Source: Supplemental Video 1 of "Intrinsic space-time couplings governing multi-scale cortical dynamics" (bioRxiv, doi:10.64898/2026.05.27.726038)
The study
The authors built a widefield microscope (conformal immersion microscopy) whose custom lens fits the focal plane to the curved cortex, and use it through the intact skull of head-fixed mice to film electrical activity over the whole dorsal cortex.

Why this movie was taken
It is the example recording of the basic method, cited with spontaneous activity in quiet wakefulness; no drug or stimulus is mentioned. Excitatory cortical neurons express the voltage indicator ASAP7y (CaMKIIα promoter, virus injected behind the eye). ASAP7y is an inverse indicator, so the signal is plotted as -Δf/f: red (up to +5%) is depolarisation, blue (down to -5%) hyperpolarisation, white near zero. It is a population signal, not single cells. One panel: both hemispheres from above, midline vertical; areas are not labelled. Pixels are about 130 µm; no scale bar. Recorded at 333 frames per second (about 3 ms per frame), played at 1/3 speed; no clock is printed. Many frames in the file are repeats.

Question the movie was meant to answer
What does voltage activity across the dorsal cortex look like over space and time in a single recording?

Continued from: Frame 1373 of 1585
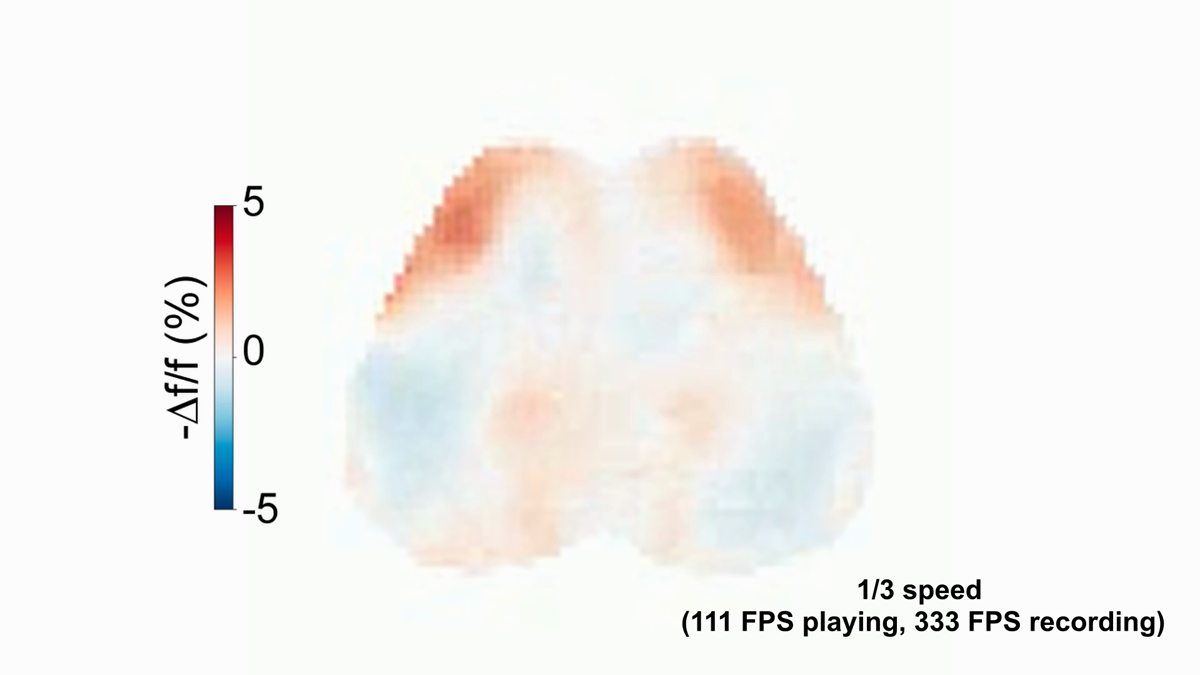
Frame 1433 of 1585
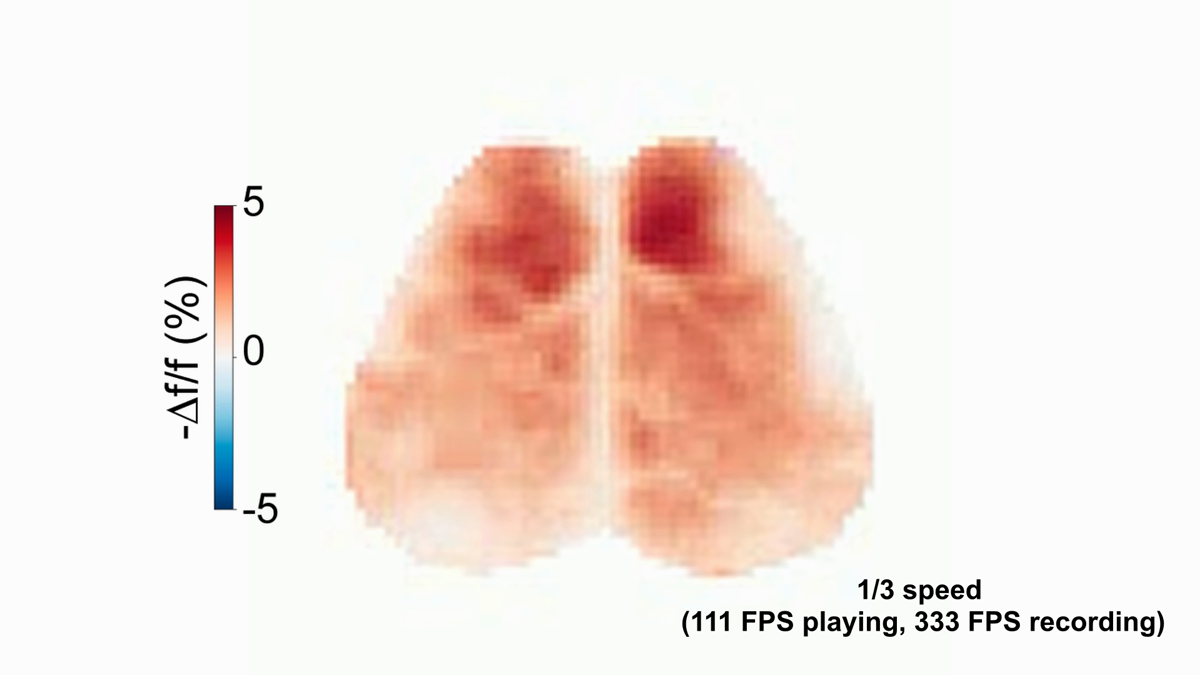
The cortex swings repeatedly between a medial-posterior network and a frontolateral one, then depolarises both together. After a shared trough of about -2 to -3% lasting roughly 0.15 s, medial frontal, retrosplenial and visual populations rise to 2-3% while anterolateral cortex stays near -1%. Frontal cortex next falls to about -3 to -4% while posterior cortex keeps a weak depolarisation. Small one-sided motor and lateral patches then light up, and about 40 ms later motor and face populations saturate equally in both hemispheres as retrosplenial cortex dips to about -1 to -2%. Separate thalamic inputs could produce this opposition, with local inhibition sharpening it; the one-sided start could mean one hemisphere ignites first and callosal fibres recruit the other.

The excitation then moves back into the paired limb or trunk patches at 3-4%, slightly stronger in one hemisphere, as it did after an earlier bilateral surge. Small face-cortex edges again outlast it, supporting their more sustained excitation, while limb or trunk cortex undershoots to -2 to -3%. Posterolateral corners next reach 3-5% in both hemispheres.

Now most cortex holds 1-3%, with paired medial frontal cores at 4-5%, while anterolateral cortex is near baseline. Posterior activity may have recruited medial frontal cortex through association fibres, though shared thalamic drive is equally possible.

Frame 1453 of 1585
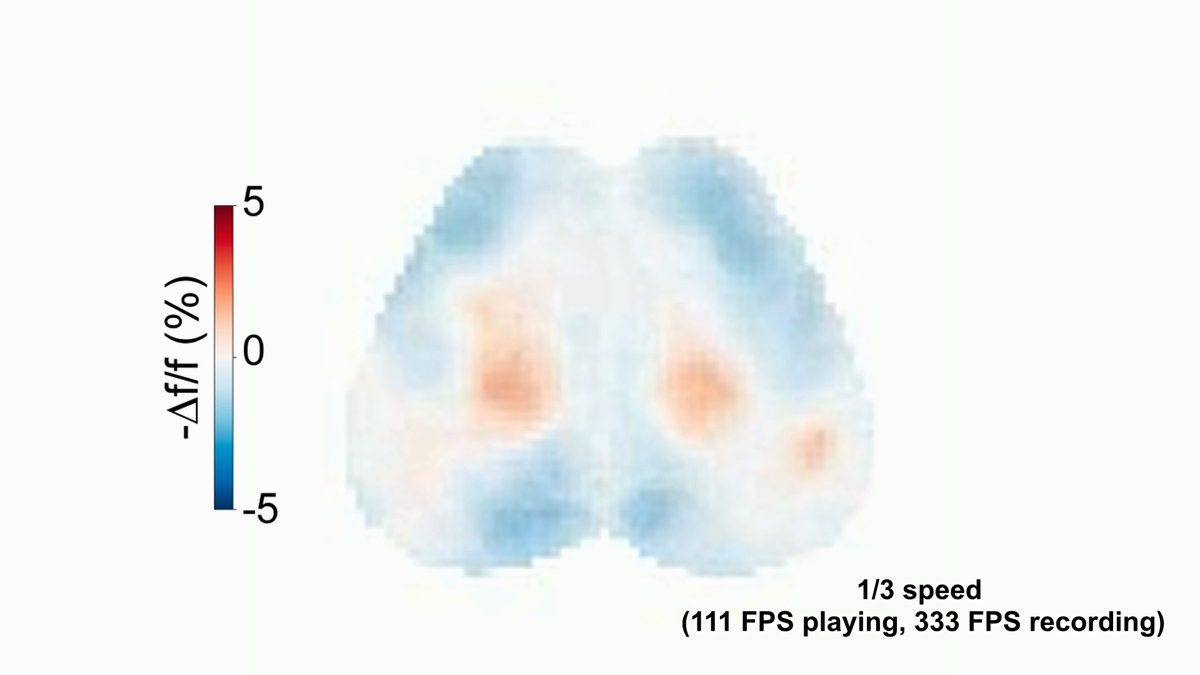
The paired somatosensory patches, probably limb or trunk cortex, climb out of a shared trough ahead of almost everything around them. The broad depolarisation first collapses to about -1 to -2% within about 40 ms, with a one-sided core near -3% at one of these sites. Nearly all areas then sink to about -2 to -4%, the patches included, but lateral somatosensory cortex eases first while medial frontal, retrosplenial and visual populations stay near -3%. Next to that early-recovering band, both patches swing from -3 to -4% to about +1% in roughly 80 ms and reach 2% while frontal and posterior cortex are still deeply hyperpolarised.

The patches stay in place with sharp borders, so paired thalamic input amplified by local recurrent excitation is more likely than a travelling wave, although lateral somatosensory or callosal fibres may help recruit them. The medial frontal cores go from most depolarised to among the deepest, but the stronger one does not fall further, arguing against simple fatigue.

Most cortex is now near baseline, the patches persist at 1-2%, and frontolateral and medial posterior cortex remain near -2%. A small posterolateral patch depolarises clearly on one side only.

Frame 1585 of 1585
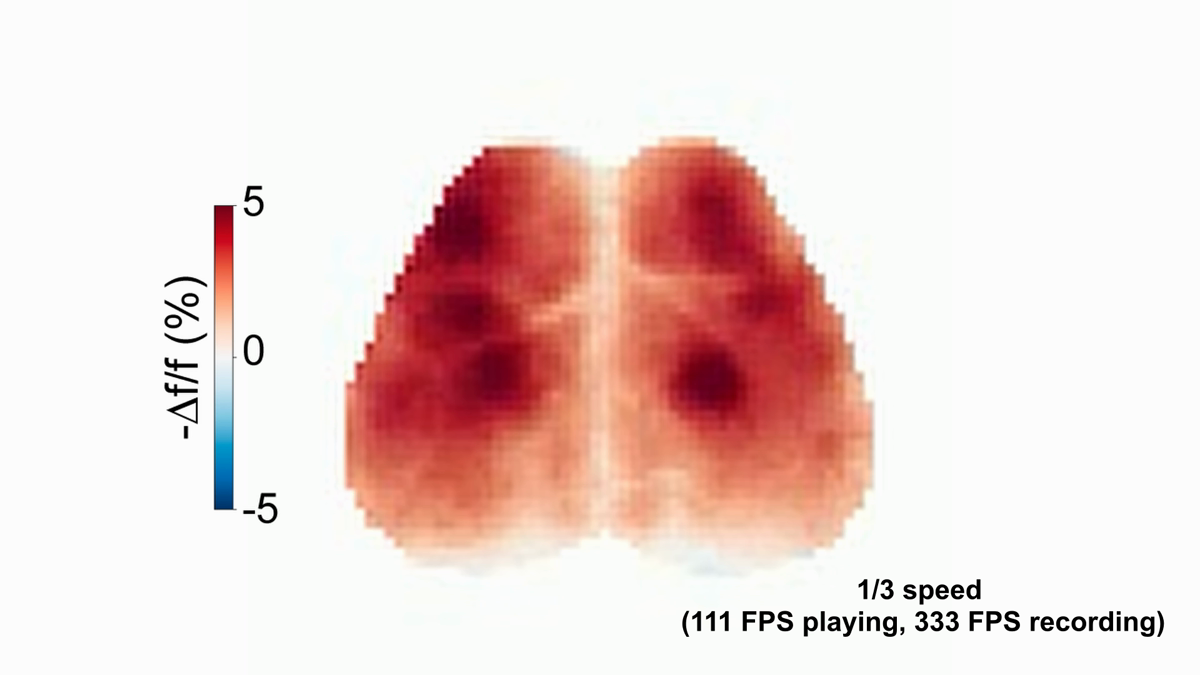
Over about 1.8 s, frontal, limb or trunk, and posterior-medial populations take turns several times, and the recording ends in a broad bilateral depolarisation. Motor and limb or trunk cortex first dip to -2 to -3% while medial frontal and posterior cortex is positive; motor and face populations then surge to about 4%, and limb or trunk patches follow at about 3% while frontal cortex is back near baseline. Frontal dips and weaker surges follow, including one drop to about -4% frontolaterally.

A trough of -2 to -4% then spreads over most areas, sparing a lateral somatosensory patch on one side. The limb or trunk patches lead out of it, reaching 3% in both hemispheres while visual cortex is still negative; frontal cortex follows. Shortly afterwards face cortex saturates at both edges while limb or trunk and medial cortex falls to about -3%, repeating the opposition between these areas.

After another weak dip, with paired retrosplenial and medial parietal spots positive first, the limb or trunk patches now saturate along with motor cortex, more broadly in the hemisphere that had the spared patch. Strong shared thalamic drive, amplified by local recurrent excitation, probably recruits both; the back edge stays near baseline.

Over the whole recording, spontaneous voltage is mostly bilateral but regionally organised: recurring networks combine differently from swing to swing, with no fixed leader.

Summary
Excitatory populations across the mouse dorsal cortex swing together in voltage, probably because thalamic drive, recurrent excitation and inhibition change across many areas at once. Early on, motor and face cortex flickers at about 5 cycles per second, with a burst that saturates the scale by 97, before two large shared swings (217-245). A patchy lull of 2-3 s follows (265-460). A posterior-medial rhythm of about 3 per second then gives way to opposed frontal and posterior swings (460-600). Frontal surges are followed by paired limb or trunk dips (700, 766-778), and posterior cortex dips separately (859-865). From about 1050 the swings grow larger and more cortex-wide, with saturating surges (1069, 1120, 1150, 1213, 1255, 1366, 1411). The largest, at 1300, saturates more than 60% of each hemisphere. Another broad depolarisation ends the recording (1585).

No clock is shown. Played at one third speed, the file most likely runs at 24 frames per second, so each file frame is about 14 ms and the movie covers about 21 s. It shows only one recorded sample in four or five, and no repeats were found among the frames checked.

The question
Spontaneous voltage activity looks like fast, mostly bilateral swings of several percent in both directions, mainly at 2-5 per second, arranged in recurring regional networks. Matching points in the two hemispheres are strongly correlated (typically about 0.9). Frontal and posterior cortex can oppose each other (592, 1085), compact paired patches can act almost alone (769, 1453), or most areas can depolarise together (1300). Average cortical activity explains about 40% of the variance in the lull and about 80% around 1225-1400, so how global the activity is changes within seconds.

The movie answers clearly what the spatial patterns look like in this recording, and partly how they evolve. Many transitions finish within 40 ms, so propagation speed cannot be measured from these samples. Areas are inferred, peaks clip at 5%, and slow blood-volume or motion signals contribute along the midline and vessels. One recording without behaviour cannot show what is typical or what drives it.

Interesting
1. The probable limb or trunk patches keep their place while changing sign, and their relation to frontal cortex changes. They dip just after early frontal surges (97, 700, 766), escape once (853), and later saturate with or just after them (1069, 1150, 1219, 1585). They could be fixed thalamocortical modules that frontal cortex can either suppress or recruit. The stable location is fairly certain; identity and mechanism are not. Map them with limb stimulation, then silence motor cortex or the matching thalamus.

2. Retrosplenial and visual cortex has its own slower rhythm (460-540), sometimes turns before other areas (1111, 1198) and sometimes lets go last (1305). It could be a loosely coupled network with its own thalamic input; 5-Hz bouts shared by these two areas are known in awake mice [PMC12894671]. Confidence is moderate for separate behaviour, low for leadership. Measure lags at the full recording rate, then silence retrosplenial cortex or anterior thalamus.

3. One hemisphere can carry a focal or stronger event (913, 1222), and the stronger side can switch within about 40 ms (1252 to 1255). Callosal recruitment with a short delay, or uneven thalamic drive, could explain this; simple fatigue fits poorly. The asymmetry is clear; the cause is a guess. Film face and limbs for one-sided movement, record interneurons, then silence callosal axons.

